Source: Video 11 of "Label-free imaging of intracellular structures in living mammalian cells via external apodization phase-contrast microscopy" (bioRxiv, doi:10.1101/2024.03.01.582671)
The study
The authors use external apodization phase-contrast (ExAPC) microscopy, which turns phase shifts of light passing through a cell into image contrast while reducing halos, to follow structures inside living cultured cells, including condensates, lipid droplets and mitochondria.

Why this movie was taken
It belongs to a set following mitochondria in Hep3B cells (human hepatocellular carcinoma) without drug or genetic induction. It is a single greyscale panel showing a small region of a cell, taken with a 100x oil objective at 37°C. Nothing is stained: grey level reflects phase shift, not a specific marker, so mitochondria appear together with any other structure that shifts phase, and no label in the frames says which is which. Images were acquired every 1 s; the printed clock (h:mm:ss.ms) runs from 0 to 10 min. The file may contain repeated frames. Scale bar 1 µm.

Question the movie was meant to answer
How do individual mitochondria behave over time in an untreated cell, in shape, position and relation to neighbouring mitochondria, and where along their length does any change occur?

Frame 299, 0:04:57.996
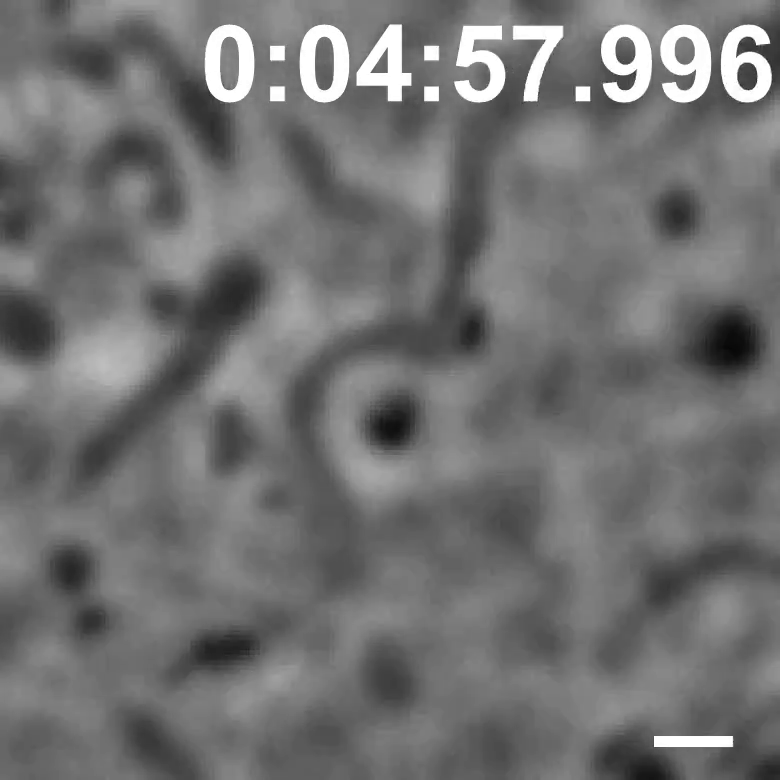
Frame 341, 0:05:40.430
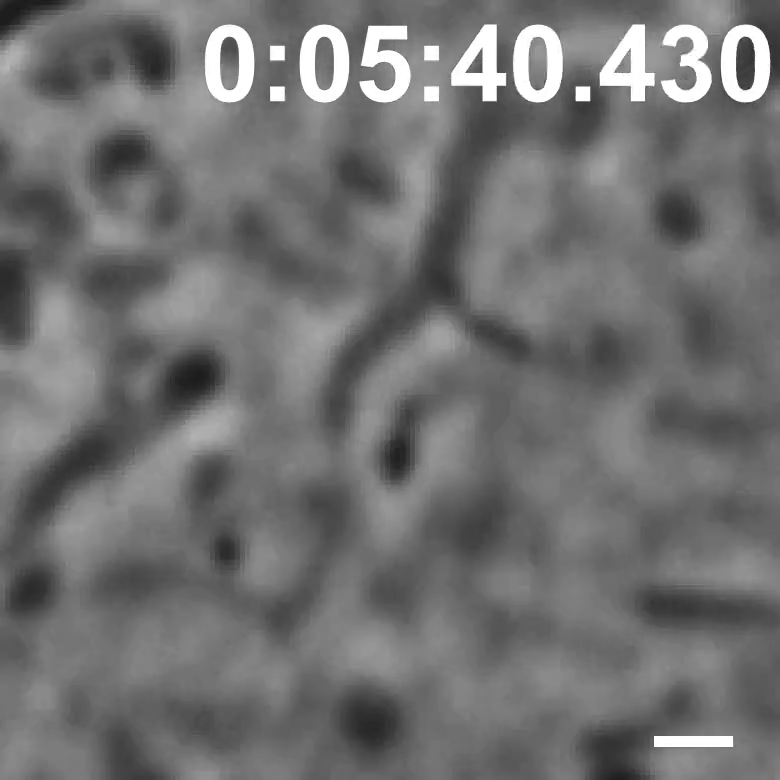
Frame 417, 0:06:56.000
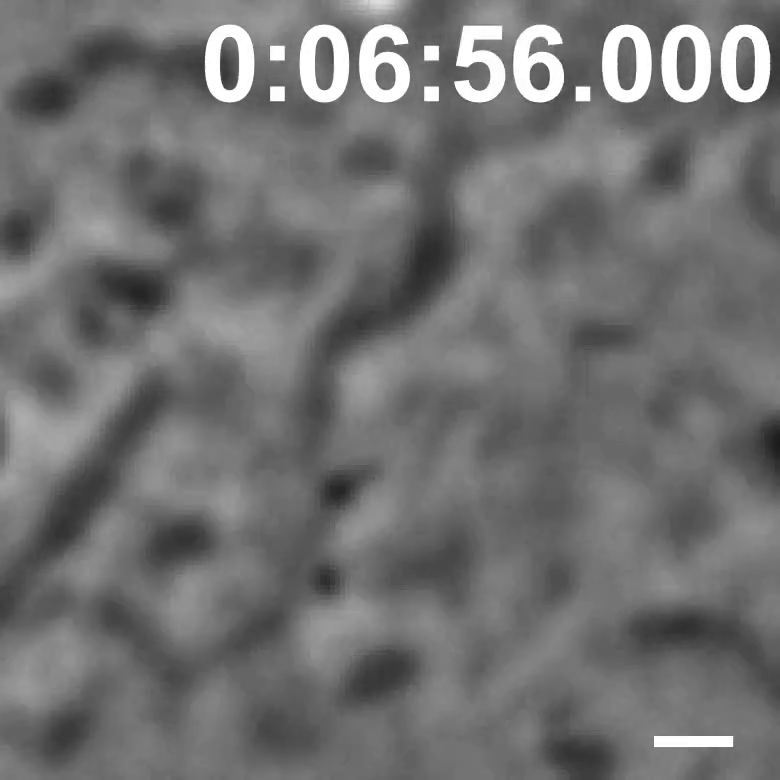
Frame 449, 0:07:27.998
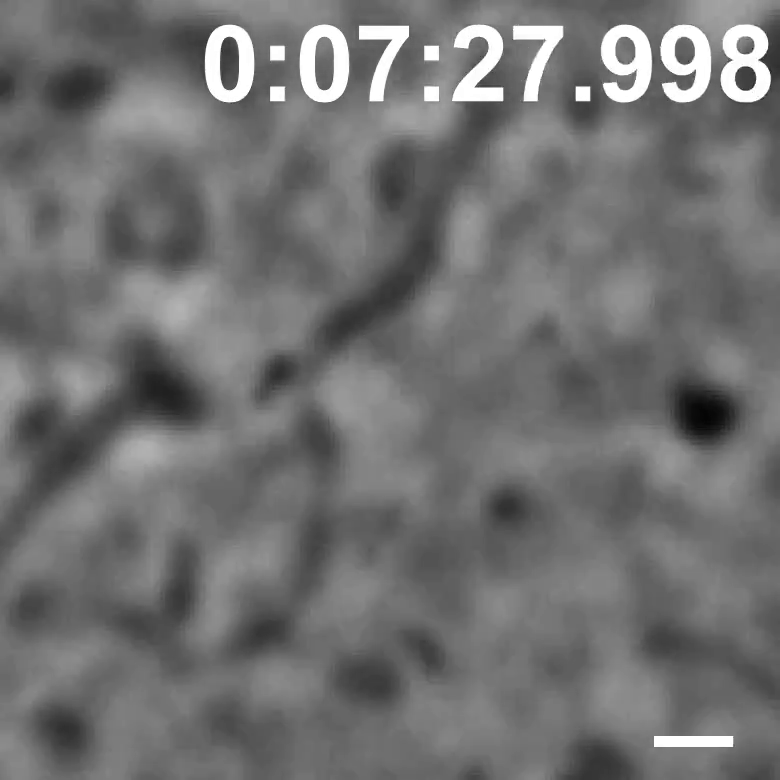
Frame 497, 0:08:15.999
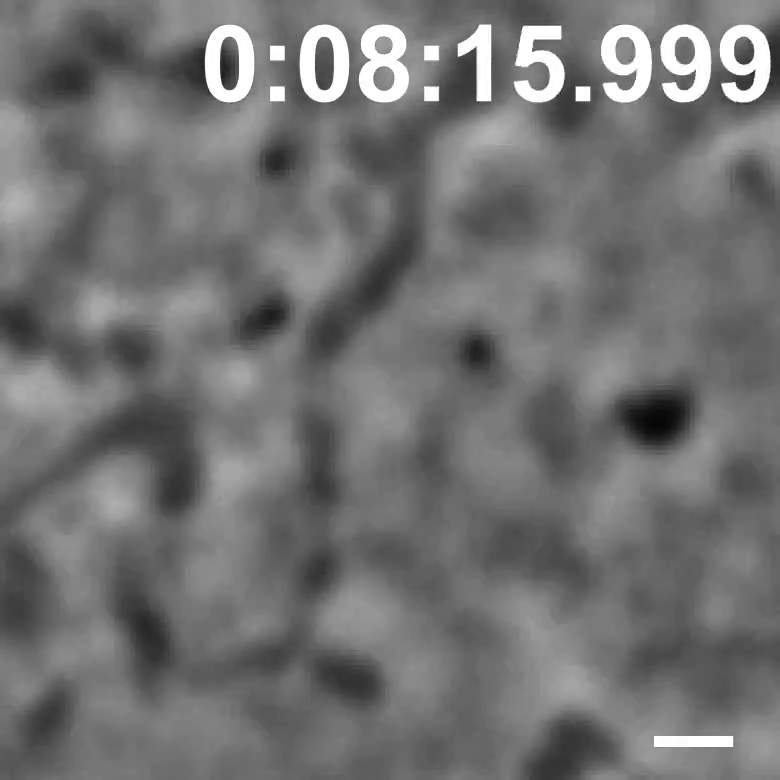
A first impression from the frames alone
A cast-off branch fragment may rejoin the other end of its parent network. Seen: a rod about 0.8 µm long is clear of the branch base by frame 299. A similar rod recurs in nearly every later sheet sample (309, 326, 341, 361, 378, 395, 412, 417, 429, 446, 449, 463), moving slowly downward. It lies against the network's lower tail by about 463-497. A branched or V-shaped form occupies that place at 515-573. Inference: if this is one object, its independent movement supports a real division at 286-298, which the notes left open. The same piece would then be cut from one site and attached at another on the same network. Established: fission and fusion cycles recycle mitochondrial segments. Following one fragment back to its parent without labels would be unusual. An earlier touch at about 361 suggests more than one attempt. Samples are many seconds apart, so identity is probable, not certain.

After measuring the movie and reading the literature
Shed mitochondrial tip re-docks on its former network
In one unstained liver-cancer cell, one micrometre-long piece of mitochondrion lost its visible link to a network, moved separately for about two and a half minutes with passing touches, then settled against that network's other end; whether it fused was not tested.

What cannot be decided comes first. Fusion needs a matrix label and division needs z-sections; this single-plane, unlabelled movie has neither. The one substitute tried, shared motion, failed: after docking the rod-to-arm distance varied more (SD 0.22 µm) than before (0.15) or than the distance to a non-partner (0.10).

What is seen is one fragment in one cell. At about 1:47 the lower mitochondrion meets the side of the upper one, the event printed in Figure 6F, leaving the upper tip as a side branch. At frames 277-299 this becomes a stub and then a rod about 1 µm long. Continuity with the junction is at background by 297-303, but it also read low at 261-265 when the branch looked attached, so division is likely rather than shown.

The rod then moves about 1.8 µm by frame 449. A hand-guided track gave a median step of 0.08 µm and a maximum of 0.43 µm per 2 s, with other compact objects typically 1.3 µm away. It is faint and fast at 327-345, where identity is weakest. It was not always alone: it merges with a neighbour in most segmentations at 353-389 and seems to touch the arm tip at 371-381 before coming clear.

Lasting docking on the left tail arm is clear. Continuity exceeded 0.5 in 0 of 19 frames at 401-437 and in 39 of 43 at 481-565; an unrelated body stayed below zero in 6 of 6. The V-shaped form is rod plus arm tip.

Several measurements oppose 'rejoined its parent'. A waist appears from 511 and the V resolves into blobs at 559-571. Rod to right arm stayed at 0.16 or less in 5 of 5 frames at 493-553, left arm to right arm at 0.37 or less from 441, and right arm to trunk was lost from 517. That measure misses thin links visible at 429, so it does not prove a break, but the arm may already have been nearly separate. Contact without fusion, a class shown in Figure 6L, is as likely as fusion.

Figure 6F stops at 4:00, and I found no description of the later fragment. The nearest opened paper, PMC3359327, reports fission followed by fusion as the commonest HeLa sequence, with a branched mitochondrion as example. What remains new is one label-free path from a fresh junction to the opposite tail. It was seen in 0 of 3 other movies, sampled coarsely. No cause was tested, and nothing here extends beyond this fragment.

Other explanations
1. Lasting contact without fusion (0.45, equal to fusion). For: waist from 511, blobs at 559-571, no steadier spacing, an earlier contact at 353-389 that came undone, and the authors' continuous-interaction class (Figure 6L). Against: bottleneck near 1.0 at 465-477 and 493-501, which phase contrast gives equally for touching membranes.
2. Overlap at different depth (0.1). For: single plane, varying focus. Against: 39 of 43 frames continuous over 84 s at 481-565 while the bodies bend and shift.
3. Identity swap at 327-345 (0.12). For: contrast halves, largest step. Against: no second rod seen; the closest object, 0.35 µm at 339, appears to be the small round particle.
4. No real division, link only faint at 287-297 (0.2). For: the same low reading at 261-265. Against: the rod later turns to near-horizontal and shifts freely.
5. Rod not a mitochondrion (under 0.05): no label, but it appears to arise from the branch.

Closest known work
PMC3359327, opened by passages, is nearest. Same: fission followed by fusion was the commonest sequence in intact HeLa (0.41), and its example is a branched mitochondrion that splits and re-fuses, with another mitochondrion, 15 s later. Differs: fluorescent, 15 s sampling. What is left as new is one label-free path, at 2 s as decoded, of a side-branch tip from near a fresh end-to-side junction to the opposite tail, with fusion unproven.
PMC3486901, opened by passages: tip-to-side fusion and fission are basic moves of its network model; it also warns that overlaid organelles give false branch points, which applies here.
PMC10184899, opened by passages: fluorescent 4D fragment tracking; nothing relevant under the terms searched.
PMC12914761, opened by passages: published version of the source.
PMC9725753, abstract only: fission and fusion at shared ER-contact nodes; here the docking site differs from the loss site.
PMC2771091, kiss-and-run, cited by the source: not available, unchecked, and may describe similar cases.

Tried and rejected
Automatic threshold tracking merged or jumped at 325, 329, 335-341, 353-389 and 437-447; replaced by hand-guided waypoints with centroid refinement, which are not independent of my eye. Shared motion as a fusion test failed its control. Parent continuity at docking mostly read low but the measure misses thin links visible by eye, so it is inconclusive and counted against the claim. Straight-line profiles misread curved links. Drag by the small particle at 333-357 was not tested. Start points for the bottleneck were hand-placed and not blinded.

